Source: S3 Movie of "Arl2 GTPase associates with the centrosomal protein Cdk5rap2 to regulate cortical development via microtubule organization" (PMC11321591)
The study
The authors lower or alter Arl2 in mouse neural progenitor cells (mNPCs), in culture and in the embryonic cortex, and test what this does to proliferation, differentiation, migration, microtubules and mitochondria.

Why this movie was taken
To follow cell cycle progression live in cultured mNPCs (isolated from E14 mouse cortex) with control (shCtrl, scrambled) or Arl2 (shArl2) short hairpin RNA. Top row shCtrl, bottom row shArl2. Left: merge, with green the GFP carried by the shRNA construct and red the ViaFluor-647 live microtubule dye; right: greyscale, apparently the microtubule channel alone. A white arrow is drawn in the shArl2 panels; its meaning is not stated. The control panels are black in the last frame, although the shArl2 panels are still running. The printed clock runs from 00:00 to 14:25. The caption calls it minute:second, but 174 frames at the 5 min interval given in the methods fit hour:minute. Super-resolution spinning disk microscope, 37°C. Scale bar 10 µm.

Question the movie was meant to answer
How do control and shArl2 cells go through mitosis, and how long does it take in each?

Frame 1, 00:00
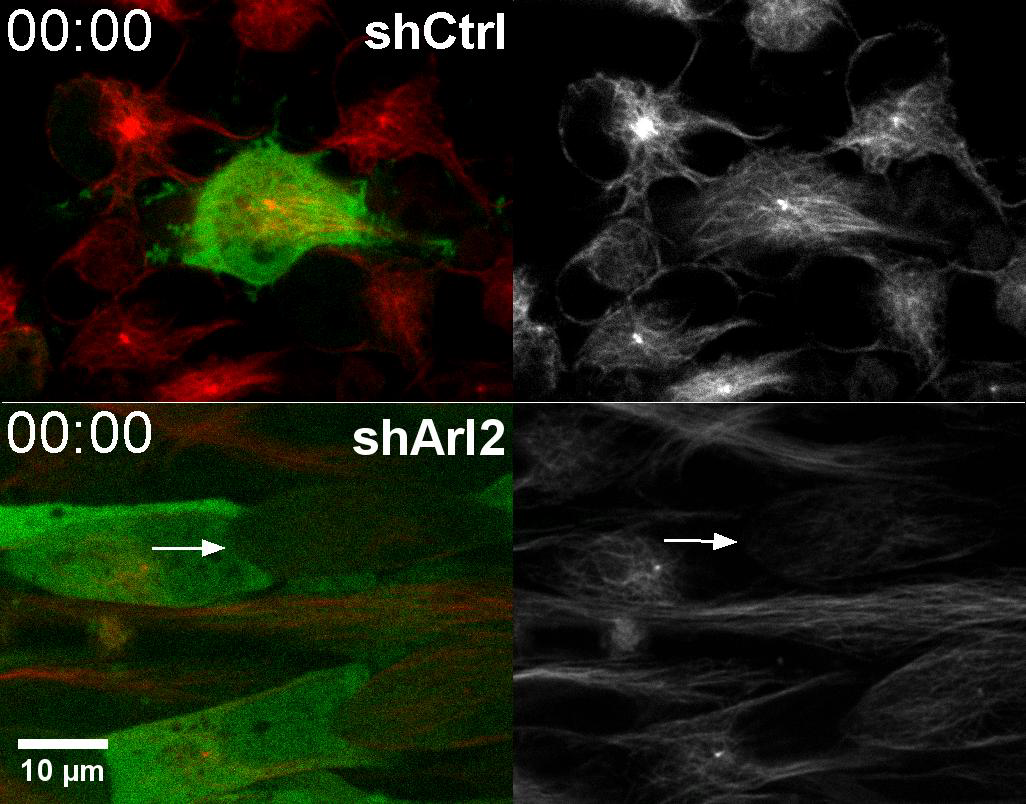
These are cultured neural progenitors from embryonic mouse cortex, dividing cells whose microtubules are rebuilt every cycle. In interphase, microtubules fan out from the centrosome to support shape and transport. At mitosis the duplicated centrosomes separate, the cell rounds up, and a bipolar spindle captures and segregates the chromosomes before cytokinesis. All this needs a supply of polymerisable tubulin, and in other systems Arl2 works with tubulin cofactors such as TBCD to assemble and maintain αβ-tubulin dimers. Knocking it down therefore tests whether progenitors can still build a spindle and leave mitosis on time; GFP marks the cells carrying the hairpin.

The GFP-positive cells in both conditions now look like interphase cells. The control cell is spread, with fine protrusions and microtubules radiating from a bright juxtanuclear focus, probably its centrosome, perhaps already duplicated. The two main shArl2 cells are elongated and also keep a focus, with a looser, fainter network around it. Arl2 loss has thus not abolished their microtubules, though knockdown is probably partial. The faintness cannot be read as lost polymer, because GFP-dim neighbours in that field also label weakly and dye loading may differ. No spindle or rounded mitotic GFP-positive cell is visible, so mitotic timing has yet to start.

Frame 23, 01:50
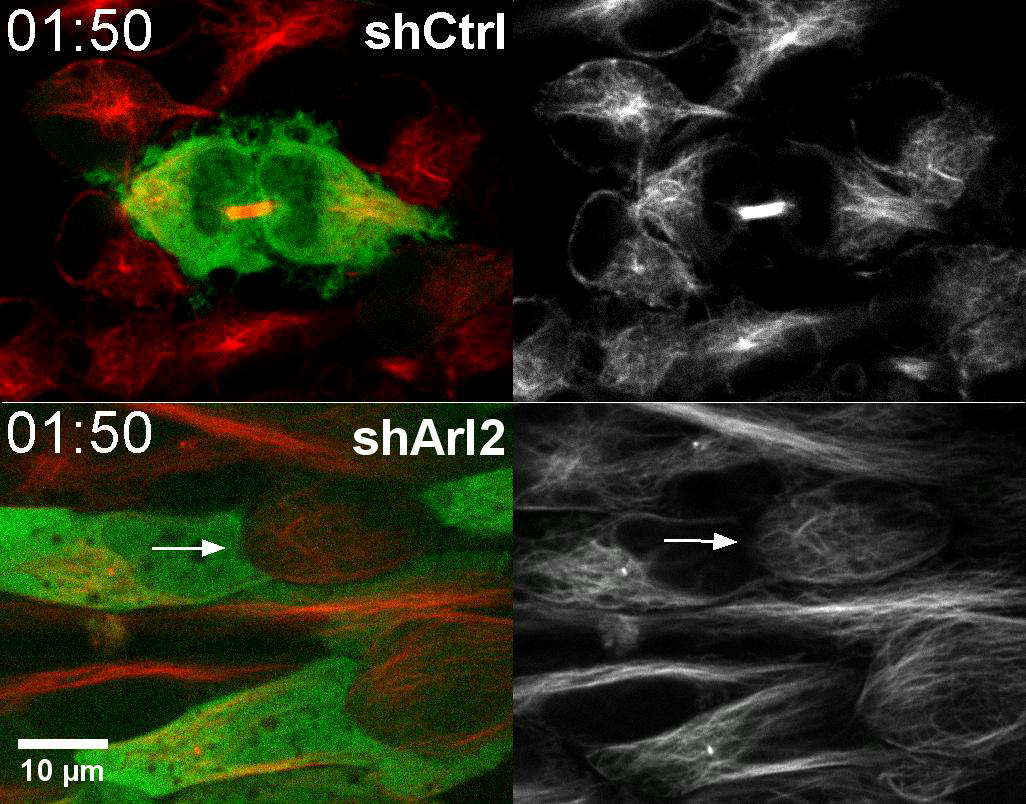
The control progenitor has passed from prophase to late cytokinesis. Its paired centrosomes, still close together at 00:45, move apart by 00:55, and GFP-excluding threads fill the nucleus at 00:50, probably condensing chromosomes. At 01:00 the interphase array collapses, leaving two short adjoining asters, so the nuclear envelope has probably just broken down. Microtubule label in the plane falls about fivefold between 00:55 and 01:05 as the cell becomes a sphere; in human cells the array also vanishes within minutes as the nuclear barrier opens (PMC5778756). Much of the spindle then probably lies outside the focal plane, until anaphase at 01:25 shows it between separated chromatin masses with a furrow starting. Array collapse to furrowing thus takes about 25 minutes.

Cytokinesis has now compacted the central spindle into a short midbody bundle, while the daughters have rebuilt nuclei, respread and regrown arrays away from the bridge. Abscission is not yet evident.

The strongly GFP-positive shArl2 cells remain in interphase, with their foci kept. Their label has brightened, but so has that of GFP-dim neighbours, so dye uptake is the likelier cause. The arrow points at a weakly GFP-positive cell that becomes a smooth oval but keeps a full microtubule mesh. Staying in interphase is not yet evidence of delay, because the cells were not synchronised.

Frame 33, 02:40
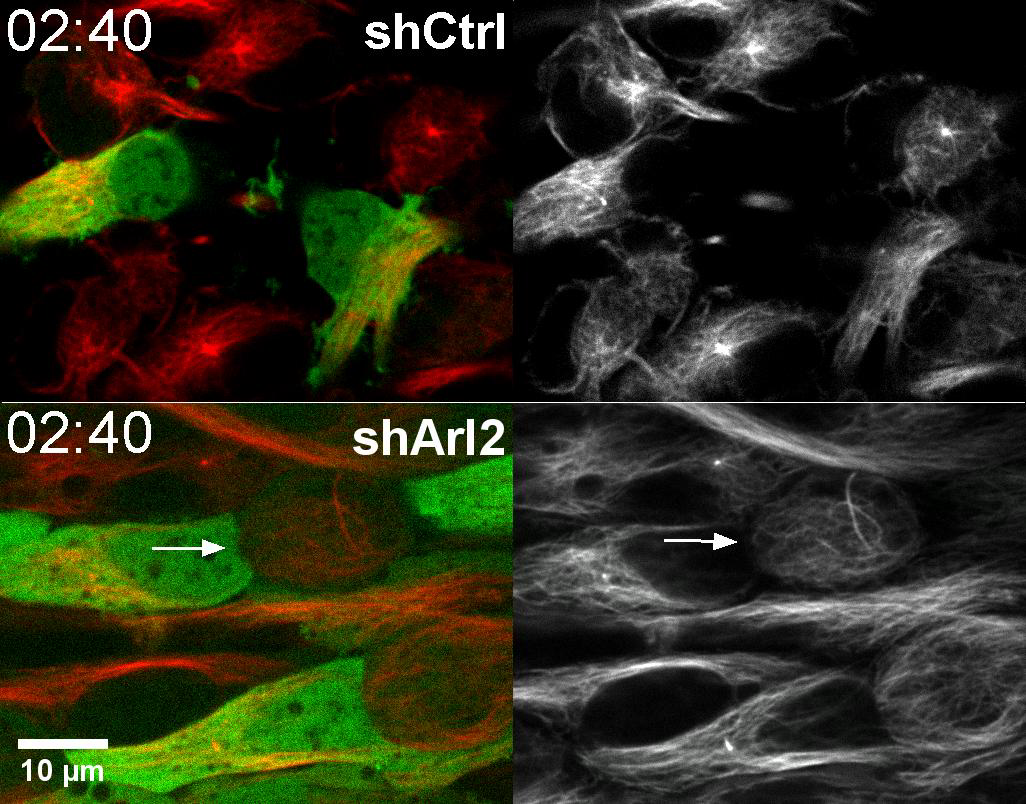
The control daughters are pulling apart and finishing cytokinesis, now as two migrating interphase cells. Each has its microtubule array on the side facing away from its sister, and one builds a microtubule-filled process there, which appears around 02:00 and later forks. This polarity probably directs adhesion and traction outward, stretching the bridge. By 02:15 only a narrow connection with the midbody remains. From 02:25 the midbody lies between cell bodies with no clear continuity, and at 02:40 it is a fainter remnant beside a scrap of GFP-containing membrane. Abscission is therefore likely about an hour after furrowing, although a thin tether outside the focal plane could persist.

The daughters' nuclei, GFP-poor at 01:50, now approach the cytoplasm in GFP level, fitting re-entry through rebuilt nuclear pores as chromatin decondenses.

The GFP-positive shArl2 cells stay in interphase, with nuclei, microtubule networks and foci intact and no rounding, so their mitosis still cannot be timed.

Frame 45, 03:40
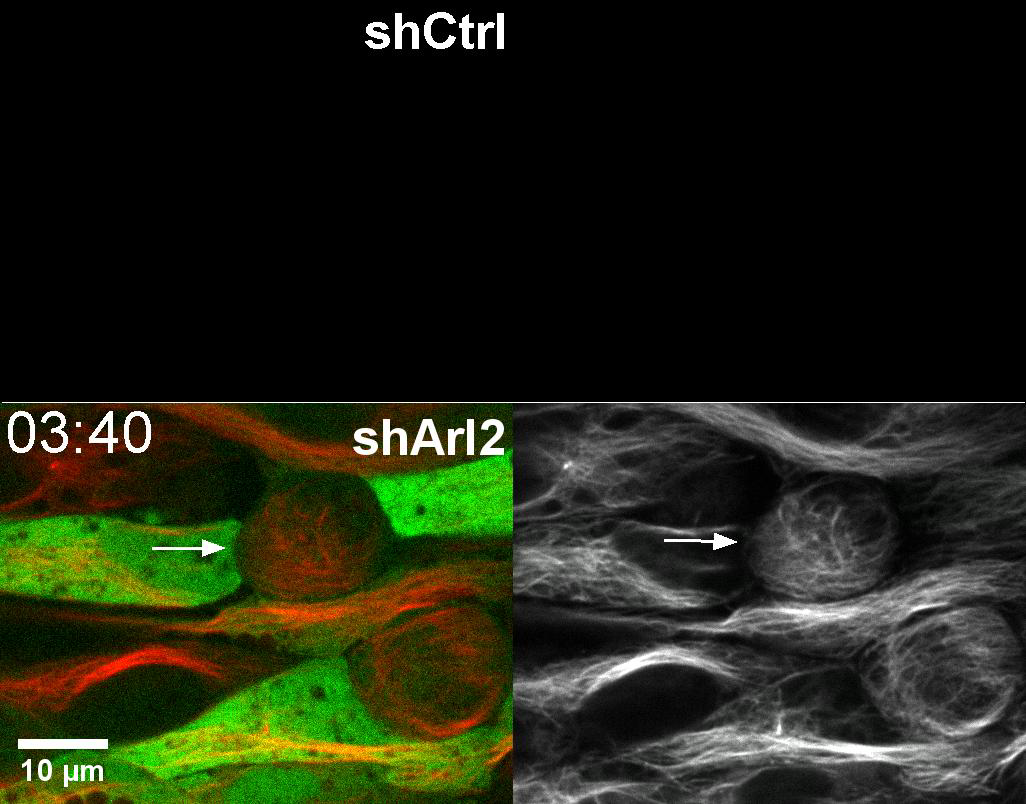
The control daughters now behave as independent cells, strengthening the case for abscission. They remain well apart with interphase arrays, while the midbody remnant persists in the gap, drifting and tilting, and lies beside one daughter by 03:05. Shed midbodies often outlast the bridge because their microtubules are tightly crosslinked. The control record ends after 03:05, so the blank panels say nothing about cell fate.

The strongly GFP-positive shArl2 cells remain in interphase, spread and with filamentous networks; the lower one keeps its short bright focus. Their mitotic clock has still not started.

A neighbour above the arrow is very probably entering mitosis. A bright focus beside its nucleus gives way at 03:20 to a compact aster in cleared cytoplasm, then by 03:40 its interior microtubule label has fallen about fourfold. The control cell passed through the same sequence as its interphase array collapsed. This neighbour's GFP is as low as in the dimmest cells of the field, so it probably lacks the hairpin. The arrowed cell has about twice that GFP and so probably carries some. It becomes more compact and its long microtubule bundle breaks into shorter curved ones, but its mesh does not collapse as its neighbour's does, and it shows no spindle.

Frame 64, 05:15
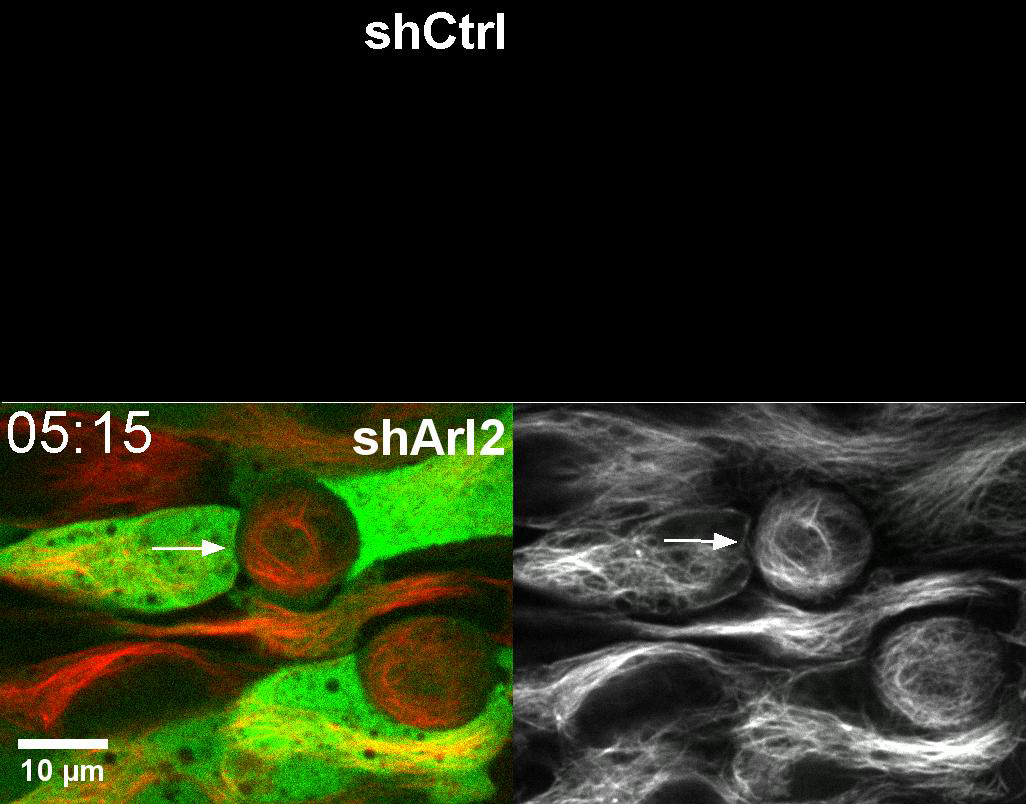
The strongly GFP-positive shArl2 cells remain in interphase, still elongated or spread with branching microtubule networks, so no mitotic interval can be timed. The lower one broadens and its network looks fuller. Its bright focus is visible until about 05:00 and then not clearly at 05:15, probably because the centrosome moved slightly out of focus.

The weakly GFP-positive cell at the arrow tip contracts gradually from about 17 to 13 µm. Its short, scattered microtubules give way to long peripheral arcs by 04:30, then to a ring around a dim core from 05:00. Microtubules confined by a shrinking, rounded cortex probably bend along it, although the ring could also skirt the nucleus. The cell stays round for over 90 minutes, yet its long microtubules never collapse as they did within about ten minutes when the control cell entered mitosis. It is therefore more likely an interphase cell losing adhesion than one held in mitosis, although without a chromosome marker this is inference. Its lower neighbour also contracts, keeping a curved meshwork.

The GFP-negative cell that entered mitosis above the arrow keeps a nearly blank interior, and its profile narrows to a slit and leaves the plane by about 04:20 as neighbouring arrays spread over the site. It may have rounded up above its neighbours. Its outcome is unseen, so the absence of daughters here does not argue against mitosis.

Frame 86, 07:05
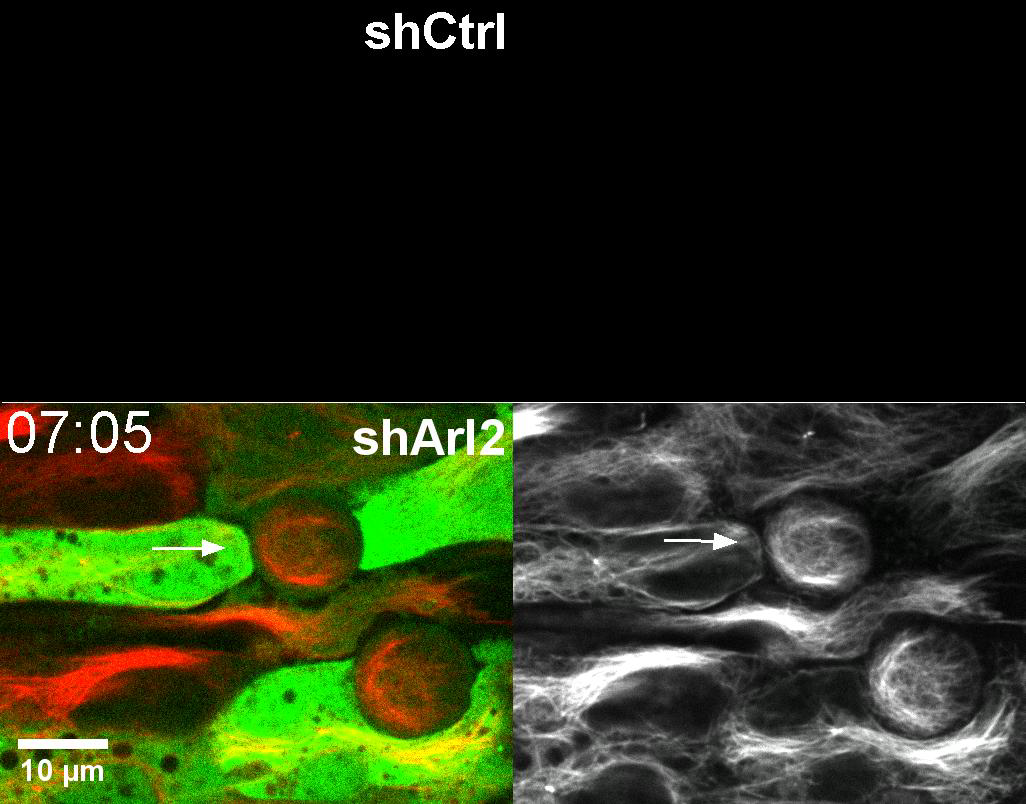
The strongly GFP-positive shArl2 cell behind the arrow stays in interphase but reorganises around its nucleus. Its dense meshwork gives way to a clear oval nucleus at the cell's blunt end, caged by long microtubules, although a shift in focal plane may contribute. Its single bright focus, probably the centrosome, moves about 4 µm away from that end and is prominent from 06:45. Pulling by cortical dynein or a repositioning nucleus could separate the two. Brightening might suggest G2 maturation, but no pair of separating foci, rounding or spindle is visible.

The weakly GFP-positive cell at the arrow tip shrinks to about 12 µm, and its ring becomes a curved meshwork with peripheral arcs. The lower round cell contracts from about 16 to 14 µm. After more than three hours round with long microtubules throughout, and no visible spindle or furrow, the arrowed cell looks still less like a mitotic one.

Above them, a GFP-negative cell at the field's edge gains a very bright, compact microtubule mass from 05:50, which moves along the edge and is largely gone from view by 07:05. It could be a central spindle or a collapsing process; only part of the cell is seen, so this is unresolved.

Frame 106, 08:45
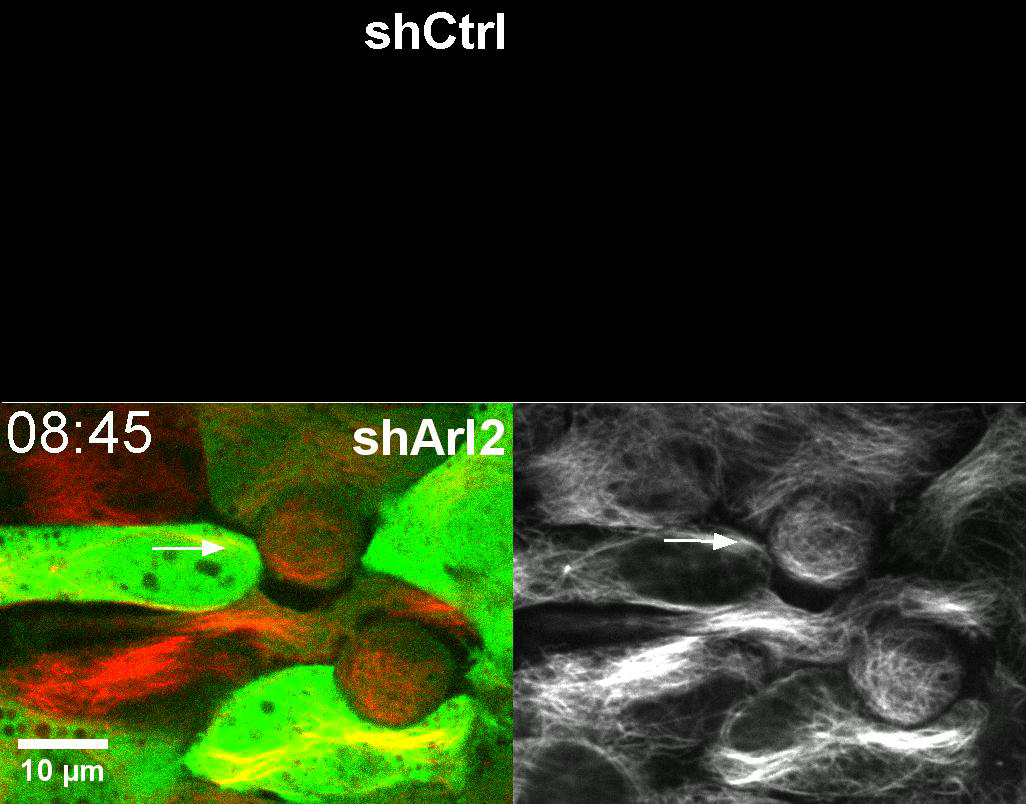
The strongly GFP-positive shArl2 cells remain in interphase, and the one behind the arrow keeps a polarised array. Its single centrosome-like focus moves about 3 µm farther from the blunt, nucleus-bearing end, mostly after 07:55, while still sending microtubules along both flanks of the nucleus. The nucleus looks fuller and clearer, with GFP-excluding bodies that are probably nucleoli. Such bodies normally disperse as mitosis begins, so with an intact nucleus, an unsplit focus and no rounding, this cell has not visibly entered mitosis. Pull on the centrosome, nuclear movement or a slight focus change could explain the separation.

The lower GFP-positive cell likewise retains a caged nucleus and a thick bundle. The GFP-positive cell to the right of the round cells spreads toward the lower one from about 08:30, so Arl2 knockdown has not stopped shape change.

Both weakly GFP-positive round cells, the arrowed one included, lose their bright peripheral arcs to a finer, more uniform meshwork by 08:45, again without a spindle or furrow. A filled meshwork is the opposite of the near-blank interior of the mitotic control cell, which further weakens the mitotic reading, although what drives the remodelling is unclear.

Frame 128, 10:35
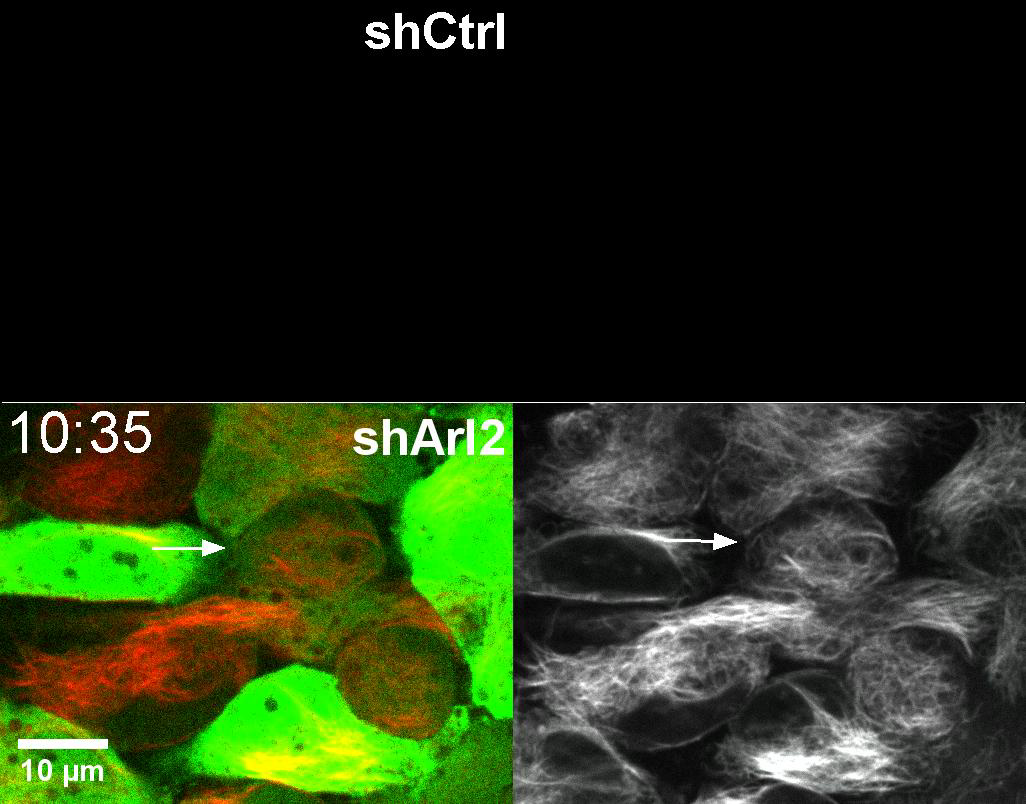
The strongly GFP-positive shArl2 cell behind the arrow is migrating, not entering mitosis. Its blunt rear retracts by about 6 µm, and the nucleus moves about 9 µm the same way, nucleoli still intact. The centrosome-like focus moves ahead of it until about 10:00 and is lost by 10:15, probably outside the field or focus. A centrosome advancing first, then the nucleus, resembles nucleokinesis in migrating neurons, where dynein pulls the nucleus along perinuclear microtubules and actomyosin can push from behind; which motor acts here is unknown. This makes traction a better explanation for the earlier separation than centrosome maturation.

The weakly GFP-positive cell at the arrow tip respreads from about 12 to 17 µm, mostly by 09:40, while a few thick bundles shift among a fine meshwork. It regains area without a furrow or daughters, and its long microtubules were present throughout, so its rounding was probably reversible loss of adhesion rather than death. Mitotic slippage is less likely for the same reason, though not excluded without a chromosome marker. Its lower neighbour stays round. No shArl2 mitosis can yet be timed.

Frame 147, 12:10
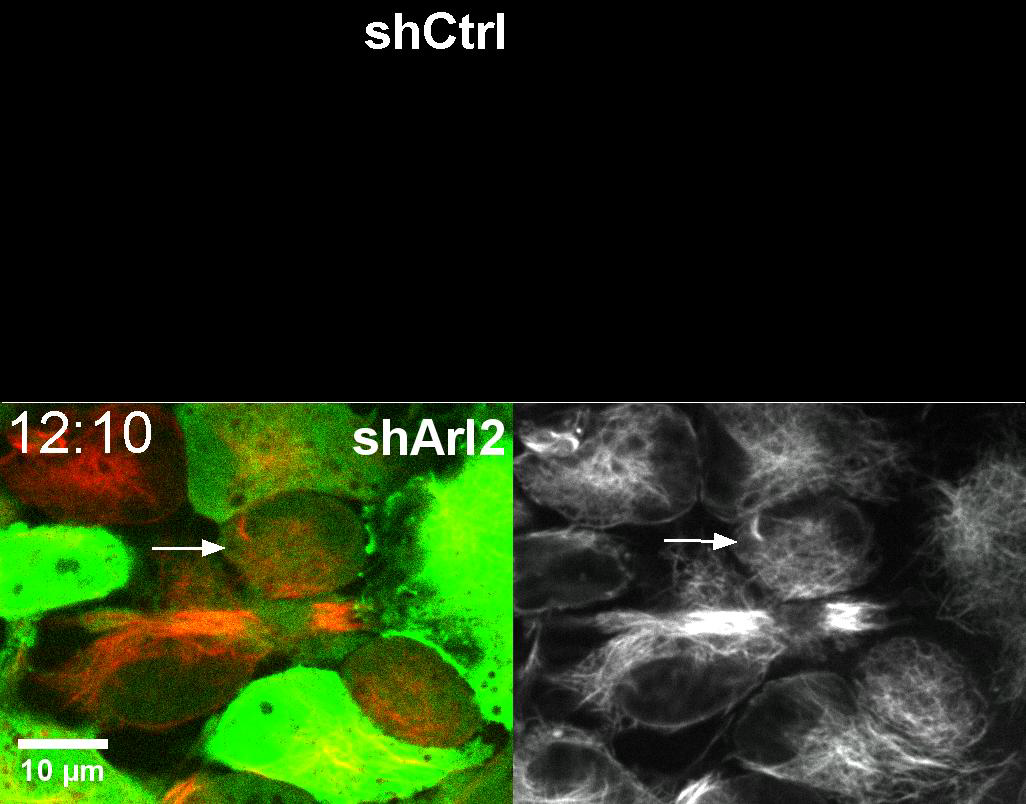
The shArl2 cells keep migrating and reshaping in interphase, so their mitosis remains untimed. The strongly GFP-positive cell moves on in the same direction: its nucleus, with nucleoli intact, advances steadily by about 6 µm, and its trailing end follows by about 8 µm, mostly after 11:40.

The weakly GFP-positive cell at the arrow tip contracts again from about 17 to 14 µm, with a sharper outline. Its meshwork persists, with a short curved bundle at one edge by 12:10, but no spindle or furrow. Rounding again with its microtubules in place fits changing adhesion better than mitotic arrest, which would normally dissolve the interphase array. Nearby, the large GFP-positive cell retracts about 4 µm, leaving membrane scraps from about 11:20.

Below the arrowed cell, two collinear microtubule bundles condense by 12:10. Their roughly 6 µm gap is wide for a midbody, and no furrow preceded them, so they are probably interphase bundles in thin processes.

